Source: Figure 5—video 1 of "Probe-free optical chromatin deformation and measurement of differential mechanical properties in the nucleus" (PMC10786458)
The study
The authors scan an infrared laser (1455 nm) along a line beside the nucleus of living cultured cells to make a steep local temperature gradient, film the nucleus, and use the images to study the mechanics of chromatin and other nuclear compartments.

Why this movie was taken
It is part of the analysis of how nucleoli and the chromatin around them respond to the stimulus. One NIH-3T3 (mouse fibroblast) nucleus is shown in a single panel. White is GFP-H2b, a histone label for chromatin; magenta is a live nucleolar dye. The laser line lies along the bottom of the nucleus. Spinning disk confocal; chamber held at 36°C; the usual laser setting warms the nucleus by about 2°C on average. The two channels were recorded one after the other at 2 frames per second; playback is stated as 8× real time (16 fps). Stimulation lasts 10 s; the general protocol is 20 s before, 10 s on, 30 s after, but this is not confirmed for this file. About half of the file's frames appear to be duplicates. No clock or scale bar is seen in the first and last frames.

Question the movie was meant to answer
What, if anything, happens to the position and shape of the chromatin and the nucleoli during and after the stimulus?

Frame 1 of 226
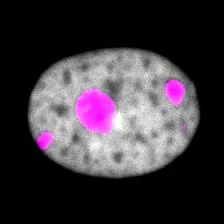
This is an interphase fibroblast nucleus, in which GFP-H2b shows chromatin filling most of the interior inside a smooth oval boundary, with no condensed mitotic chromosomes. The dye marks one large central nucleolus and two smaller ones near opposite ends, the smallest against the nuclear edge. Nucleoli are where rRNA is made and ribosomes are assembled. They have no membrane and are known from other work to behave much like viscous droplets, while chromatin is a polymer network tethered to the lamina and to nucleolar surfaces. The very dense H2b patch against the large nucleolus is probably a chromocenter, the clustered pericentromeric heterochromatin typical of mouse cells. Chromatin-poor gaps that lack nucleolar dye are probably interchromatin compartments, some perhaps nuclear speckles.

The laser will heat the long side nearest the smallest nucleolus, setting up a temperature gradient across the nucleus. If this drives material along the gradient, the way chromatin and nucleoli shift, deform and recover should reveal their stiffness, viscosity and coupling. Whole-nucleus drift or thermal expansion would have to be separated from such internal motion.

The nucleus now looks unperturbed: its outline is smooth, its nucleoli are compact and rounded, and chromatin shows no obvious pile-up or depletion along the side to be heated. This is probably the pre-stimulus baseline, though one frame cannot show motion or confirm that the laser is off.

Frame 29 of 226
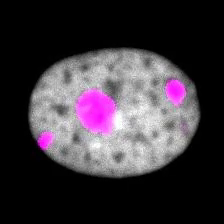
The nucleus stays mechanically quiet over this interval, with chromatin and nucleoli holding their places. The same interchromatin gaps, the dense H2b patch on the large nucleolus and all three nucleoli keep their arrangement. The slight displacements of the outline and the smaller nucleoli, and a marginally sharper corner on the large nucleolus beside the dense H2b patch, are no bigger than the flicker between frames. None builds up toward or away from the side to be heated.

If about half the frames are duplicates, this covers roughly 7 s, which fits the unheated baseline suggested earlier. It shows that spontaneous chromatin motion at this scale is small over seconds, as expected for a crowded polymer constrained by its own entanglement and by attachments to the lamina and nucleoli. A later displacement that is graded from the heated side and begins abruptly would therefore stand out as a response to the stimulus.

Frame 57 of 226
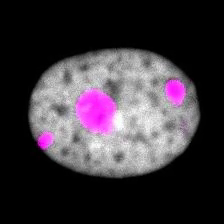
The nucleus remains at mechanical rest, with no sign yet of a response to heating. All three nucleoli keep their positions and shapes, the large one still pressed against its dense H2b patch, and the main interchromatin gaps stay in the same arrangement. Chromatin along the side to be heated neither thins nor piles up. A few small gaps become fainter or sharper, but they do so in place and without a shared direction, so this is probably local chromatin fluctuation or noise rather than transport.

A faint patch of nucleolar dye near the nuclear edge, beside the nucleolus farthest from the smallest one, also persists. It is probably part of a nucleolus lying above or below the focal plane, and its steadiness argues against a large focus shift.

If about half the frames are duplicates, roughly 14 s have now passed, still within the expected 20 s baseline. The stable arrangement gives a good reference for measuring later displacement.

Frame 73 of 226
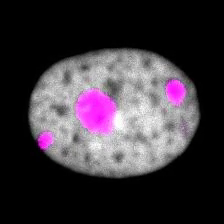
The nucleus stays at rest, and neither chromatin nor nucleoli show a response to heating yet. The large nucleolus and its adjoining dense H2b patch keep the same contact. The two smaller nucleoli hold their positions, including the one at the nuclear edge, and the chromatin-poor gaps nearest the side to be heated have not shifted relative to those on the far side. The H2b-rich region between the large nucleolus and the nucleolus at the opposite end changes in fine texture, but this comes and goes without direction, so noise or small local chromatin fluctuations explain it better than flow.

If about half the frames are duplicates, roughly 18 s have passed, so the laser is probably still off and its expected start is close. The steady arrangement also argues against slow whole-nucleus drift as the source of any abrupt shift that follows.

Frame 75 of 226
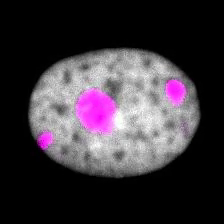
The chromatin next to the heated side has now begun to move into the nucleus, the first directed response and probably the start of laser heating. The chromatin-poor gaps nearest that side, including the one below the large nucleolus and the elongated one beyond its dense H2b patch, shift together away from the heat. Gaps on the far side stay in place. H2b signal also weakens in a band just inside the heated edge, while the nuclear outline hardly moves. This graded pattern fits internal chromatin displacement, leaving a thinned zone at the lamina, better than whole-nucleus drift. GFP dims somewhat when warmed, so not all of the lost signal need be lost chromatin.

The large nucleolus and its H2b patch shift only slightly, and no nucleolus has clearly changed shape. The onset takes about a second or less. Chromatin is probably being driven down the temperature gradient, perhaps by thermophoresis, with intranuclear flow or thermal expansion as alternatives.

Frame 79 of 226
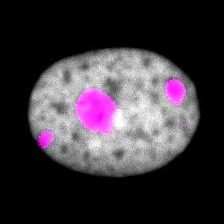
The chromatin nearest the heated side keeps moving inward, so the response is sustained rather than a single jump at laser onset. Over roughly one second, the round gap close to that side moves by a little over one percent of the nuclear short axis, about as far again as in the first step. It advances evenly through the interval. The elongated gap beyond the chromocenter keeps pace with it or slightly exceeds it, while most far-side gaps are only beginning to follow. The heated boundary shifts inward by well under half as much, so the H2b-poor band there persists, as expected if lamina-tethered chromatin is stretched as its neighbours move away. Chromatin deeper in is probably being compressed. Heat-induced GFP dimming may contribute to the thinning.

The large nucleolus and its chromocenter stay in contact. The nucleolus's corner there looks more pointed, but similar sharpening occurred at baseline and its overall proportions are unchanged, so deformation is not secure. The out-of-focus patch of nucleolar dye shrinks, so a slight focus change or out-of-plane motion cannot be excluded. That alone would not readily explain displacement graded from the heated side.

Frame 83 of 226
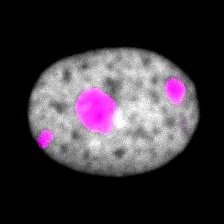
The displacement is now spreading across the nucleus: chromatin near the heated side still moves away from the heat, and far-side chromatin has begun to follow. The round gap nearest the heat advances more slowly than before, by under one percent of the nuclear short axis in about a second, and the elongated gap beyond the chromocenter by slightly more. Some far-side gaps, which held still at onset, now move by a similar amount. A delay that grows with distance is what a soft, draining chromatin network under steady force would show, because stress takes time to pass through it. Slight whole-nucleus movement contributes, since the outline shifts about half as far in the same direction.

The H2b-poor band at the heated edge persists, so tethered chromatin there is probably still stretched. All three nucleoli edge inward; the large one moves less than the chromatin at its sides and keeps its chromocenter contact, with a blunt corner that is not clearly growing. The nucleoli deform little so far. The faint patch of nucleolar dye has enlarged again, which weakens the earlier concern about a lasting focus change.

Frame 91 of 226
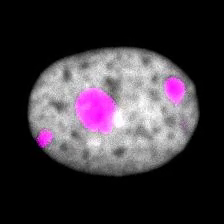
The chromatin is still creeping inward, about 4 s after onset, with steps several times smaller than the first jump. Over these roughly 2 s, the round gap closest to the heat, the gaps below the large nucleolus, the bright H2b cluster between them and the gaps beyond the chromocenter all edge further from that side. Far-side gaps do too, some by nearly as much, although the outline moves only slightly. The continued slowing fits a viscoelastic network still yielding to a sustained drive, with the far side responding later.

The nucleoli are carried inward as well, but the large one moves only about half as far as the gaps on either side of it, so chromatin is probably beginning to slip past it. The nucleolus farthest from the smallest one appears to have a fine tip toward the heat, yet its body is slightly shorter along the gradient than at baseline. It is therefore not being drawn out in that direction, and the tip is probably flicker. The large nucleolus keeps its blunt corner and chromocenter contact without clear further change, and the smallest nucleolus shows no clear shape change.

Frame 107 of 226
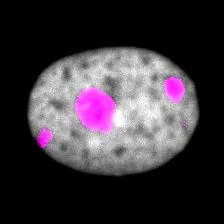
The chromatin is still creeping inward, and the far side now moves about as much as the heated side, so the displacement is evening out rather than halting. Over about 4 s, near-side gaps advance by under one percent of the nuclear short axis and several far-side gaps by a similar amount, while the outline hardly moves. The largest total displacement, nearly six percent of the short axis, is at the elongated gap beyond the chromocenter; the round gap nearest the heat has moved about four. Nothing has begun to return, so heating is probably still on. The H2b signal just inside the heated edge is down by about a quarter, and it is up by nearly a tenth across the far half. That fits stretching on one side and compression on the other, though GFP dimming and display scaling may contribute.

Chromatin streams past the large nucleolus: gaps beside it have moved roughly two to four times as far, also fanning slightly to either side, while the bright cluster on its heated side moves less than chromatin flanking it. The nucleolus shifts hardly more than the outline and keeps its proportions, so slow stretching of it is not supported. The nucleolus farthest from the smallest one has become slightly blunter, and the smallest slightly longer along the gradient. Both changes are small.

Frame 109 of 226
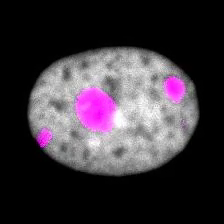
The chromatin near the heated side has reversed direction and is recoiling toward that side, the first return movement and probably the start of relaxation after the laser switches off. Within roughly half a second, the round gap nearest the heat, the gap below the large nucleolus, the bright H2b cluster between them and the elongated gap beyond the chromocenter all step back together. Far-side gaps and the far outline barely move, so this is internal recoil, not whole-nucleus drift. It comes about 8.5 s after onset at the nominal frame rate, close to the stated 10 s stimulus.

Such prompt recoil suggests the chromatin stored elastic strain during heating, though how complete it will be is not yet clear. H2b signal at the heated edge also brightens, probably because cooling restores GFP fluorescence as well as because chromatin returns.

None of the three nucleoli has yet moved back. They may lag as viscous bodies, but the two channels were recorded one after the other, so the nucleolar image could simply precede the switch-off. The large nucleolus's corner beside the chromocenter looks blunter, within its usual variation.

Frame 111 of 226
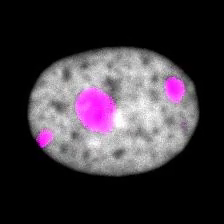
The chromatin near the heated side is still recoiling, and this second, larger step confirms that relaxation is under way rather than a single-frame fluctuation. In about half a second of real time, the elongated gap beyond the chromocenter moves back furthest, by over one percent of the nuclear short axis. The round gap nearest the heat follows by nearly as much and the small gaps below the large nucleolus by less, while far-side gaps and the outline move little. The regions displaced furthest thus return fastest, as expected if elastic strain in the compressed chromatin and stretched lamina tethers drives the return.

H2b signal rises further in the formerly thinned band and falls slightly across the far half. The opposite changes fit chromatin density evening out again. The edge recovers faster than the gaps move, so restored GFP fluorescence on cooling probably contributes there.

All three nucleoli now step back toward the heated side together, by less than the strongly displaced chromatin. Any lag behind the chromatin was therefore half a second at most. Their shapes show no secure change.

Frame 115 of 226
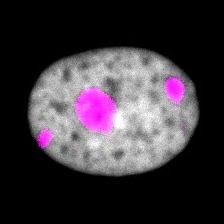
The chromatin near the heated side is still relaxing toward that side, now in smaller steps, about 2 s after the laser probably switched off. Over this second or so, the round gap nearest the heat moves back by nearly one percent of the nuclear short axis and the elongated gap beyond the chromocenter by more. Most gaps farther from the heat move less, and the outline holds. A quick recoil followed by a slower return fits a viscoelastic network, with stored elastic strain released first and the rest slowed by viscous drag; cooling time could also shape it, though heat should leave so small a volume much faster than this.

All three nucleoli continue back in the same direction, again by less than the strongly displaced chromatin. The chromocenter moves further than the large nucleolus it touches, so it probably slides along the nucleolar surface as well as carrying it. The nucleolus's corner there looks more pointed and the nucleolus farthest from the smallest one has regained a fine tip, but both features have come and gone before. Nucleolar deformation therefore remains tentative, and the smallest nucleolus shows no clear change of shape.

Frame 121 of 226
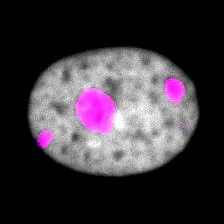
The chromatin is still returning toward the heated side, more slowly but clearly, about 3 to 4 s after the laser switched off. Over roughly 1.5 s, the elongated gap beyond the chromocenter moves back by nearly one percent of the nuclear short axis and the round gap nearest the heat by about half that. The gap toward the far end of the nucleus near the out-of-focus dye patch and some far-side gaps also move back, while the outline holds. About a third of the displacement from baseline remains at the near-side gaps, and more than half at several far-side ones. The far side was slower to respond to heating and is now slower to relax, consistent with stress passing gradually through a viscous, tethered network.

The nucleoli move back slightly too. The large nucleolus has lost the sharper point beside the chromocenter and now has a blunter flank there, although the two remain in contact. Surface tension rounding the droplet, or simple flicker, could explain the change. The smaller nucleoli show no sustained deformation.

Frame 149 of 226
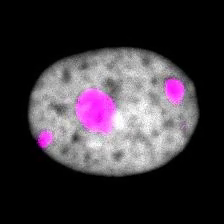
The chromatin has completed most of its slow return and is now nearly still, about 10 s after the laser went off. Over these roughly 7 s, the elongated gap beyond the chromocenter and several far-side gaps move back by about one percent of the nuclear short axis, and the round gap nearest the heated side by somewhat less. The outline changes much less. A real slow tail therefore followed the quick recoil, as expected of a viscous network relaxing after its elastic strain is released. A small inward offset of most gaps remains, close to that of the outline, so it probably reflects whole-nucleus displacement more than unrecovered internal strain.

The large nucleolus again tapers to a point beside the chromocenter, and this shape holds through the later part of the interval. That argues against steady rounding by surface tension, suggested as one explanation earlier. Attached heterochromatin may anchor the corner, but a similar corner sharpened at baseline, so this need not be a heat-induced deformation. The smaller nucleoli show no directed change of shape.

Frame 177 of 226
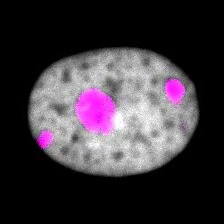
The chromatin now stays at rest, about 17 s after the laser probably switched off if half the frames are duplicates. Over these roughly 7 s, the round gap nearest the heated side, the H2b cluster below the large nucleolus and the gaps beyond the chromocenter hold their places relative to far-side gaps and the outline. Some gaps look crisper, but in place. The slow viscous tail has therefore ended or become too slow to detect, and the network is sitting in a stable configuration. Whether that is exactly the pre-heating one still needs comparison with the baseline.

The large nucleolus keeps its chromocenter contact, but its corner there sharpens and blunts again without a trend, so the earlier reading of a held point, with heterochromatin perhaps anchoring it, is weakened. The tip of the nucleolus farthest from the smallest one varies similarly. Neither nucleolus shows a progressive late shape recovery, which leaves lasting heat-induced deformation unsupported.

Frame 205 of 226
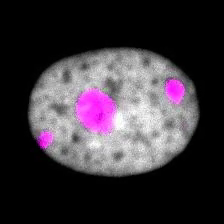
The chromatin network remains at rest, now about 24 s after the laser probably switched off. Over these roughly 7 s, the round gap nearest the heated side, the H2b cluster below the large nucleolus and the gaps beyond the chromocenter stay in place relative to far-side gaps and the outline. Small H2b texture changes between the chromocenter and the nucleolus farthest from the smallest one come and go without direction, so they are probably noise or local chromatin fluctuation.

The large nucleolus keeps its shape and chromocenter contact, and the smaller two vary only within flicker. No delayed chromatin condensation or nucleolar break-up appears, so on this timescale the mild heating seems to have acted as a mechanical push rather than triggering visible reorganization. The return was therefore nearly complete within about ten seconds of switch-off. Most gaps sit about one percent of the short axis inward of their starting places, much as the outline does, so little internal displacement is left.

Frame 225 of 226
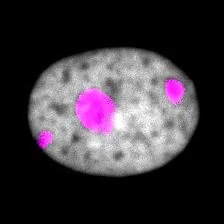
The nucleus ends the movie at mechanical rest, with no further recovery or delayed response about 29 s after the laser probably switched off. Over these last 5 s or so, the round gap nearest the heated side, the H2b cluster below the large nucleolus and the gaps beyond the chromocenter keep their places relative to the outline. The large nucleolus still touches its chromocenter, and small changes at its corner, and at the tip of the nucleolus farthest from the smallest one, remain within flicker. The out-of-focus dye patch fades and returns as before.

Across the movie, the clear response was chromatin displacement that began at the heated side, spread to the far side over seconds, then recoiled promptly near the heat and more slowly beyond. That fits a tethered viscoelastic network storing elastic strain. The large nucleolus moved far less than the chromatin flanking it and kept its proportions, so chromatin slipped around a more stationary body. Lasting nucleolar deformation is not shown. The remaining inward offset is small and similar to that of the outline, so it is probably slow movement of the whole nucleus.

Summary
Chromatin in this interphase fibroblast nucleus behaves like a tethered, viscoelastic network that moves around its large nucleolus. Every second file frame repeats the one before, so times assume four file frames per second.

Until about 18 s, chromatin and nucleoli held their arrangement. At frame 75 (about 18.5 s), chromatin nearest the heated side stepped inward, then slowed with a time constant of about 2 s. Far-side chromatin barely moved at onset and followed over about 3–5 s. By frame 107 (about 26.5 s), the round gap near the heat had moved about 4% of the nuclear short axis, the elongated gap beyond the chromocenter nearly 6%, and far-side gaps 1.5–3.5%. The outline shifted 1–2% the same way, so small whole-nucleus movement adds to larger internal strain.

Recoil began by frame 109 (about 27 s), 8.5 s after onset, near the stated 10 s. It was fast near the heat and slower on the far side, nearly complete by about 37 s (frame 149), and chromatin then rested until 56 s. The drive is probably thermophoretic, but flow or expansion could contribute.

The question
For chromatin position the answer is clear: chromatin moves away from heat, most on the heated half, and largely returns (frames 75–107, then 109–149). The heated margin is stretched, with H2b signal down about a quarter. The far half is compressed, with signal up nearly a tenth. GFP dimming and display scaling add to these changes, since part of the edge loss appeared before most of the movement. At the end most gaps lie about 1% of the short axis inward, like the outline. An unheated nucleus from the same study drifted similarly over such a time, so lasting internal displacement is not shown.

All three nucleoli shift inward and largely return. The large one moves about 1%, hardly more than the outline, and keeps its proportions. The smaller two move about 2%. During heating the smallest lengthens slightly along the gradient and the nucleolus farthest from it shortens slightly. These changes are small, opposite and near the noise, so a consistent heat-driven deformation is not shown.

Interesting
1. Chromatin slips past the large nucleolus. Gaps around it moved roughly two to five times as far, fanning slightly to either side, while chromatin against its heated face moved less than chromatin flanking it. The nucleolus may feel a different thermal force, or be held by attachments. High confidence in the relative motion, low in its cause. Test: reverse the gradient, and loosen perinucleolar heterochromatin.

2. Displacement spreads with delay. Near-side chromatin leads and far-side chromatin follows seconds later, in both heating and recovery. Stress may pass slowly through a network draining its fluid, or drag may slow the motion of the whole network. Moderate confidence. Test: vary heating duration and nuclear size, and see whether the delay grows with distance squared.

3. The chromatin-poor gaps survive displacement. The larger ones are carried inward and return recognizably, suggesting that network connections persist rather than rearrange. Moderate to high confidence for those gaps, low for what they contain. Test: co-label speckles (SRRM2) and map strain around them, with and without chromatin cutting.

4. Chromatin at the heated edge thins while the boundary moves much less. Lamina tethers could resist displacement and help power recoil. Moderate confidence in thinning, low in the tether explanation. Test: deplete lamin A/C or LBR, and correct GFP dimming using uniform heating or a less temperature-sensitive DNA label.

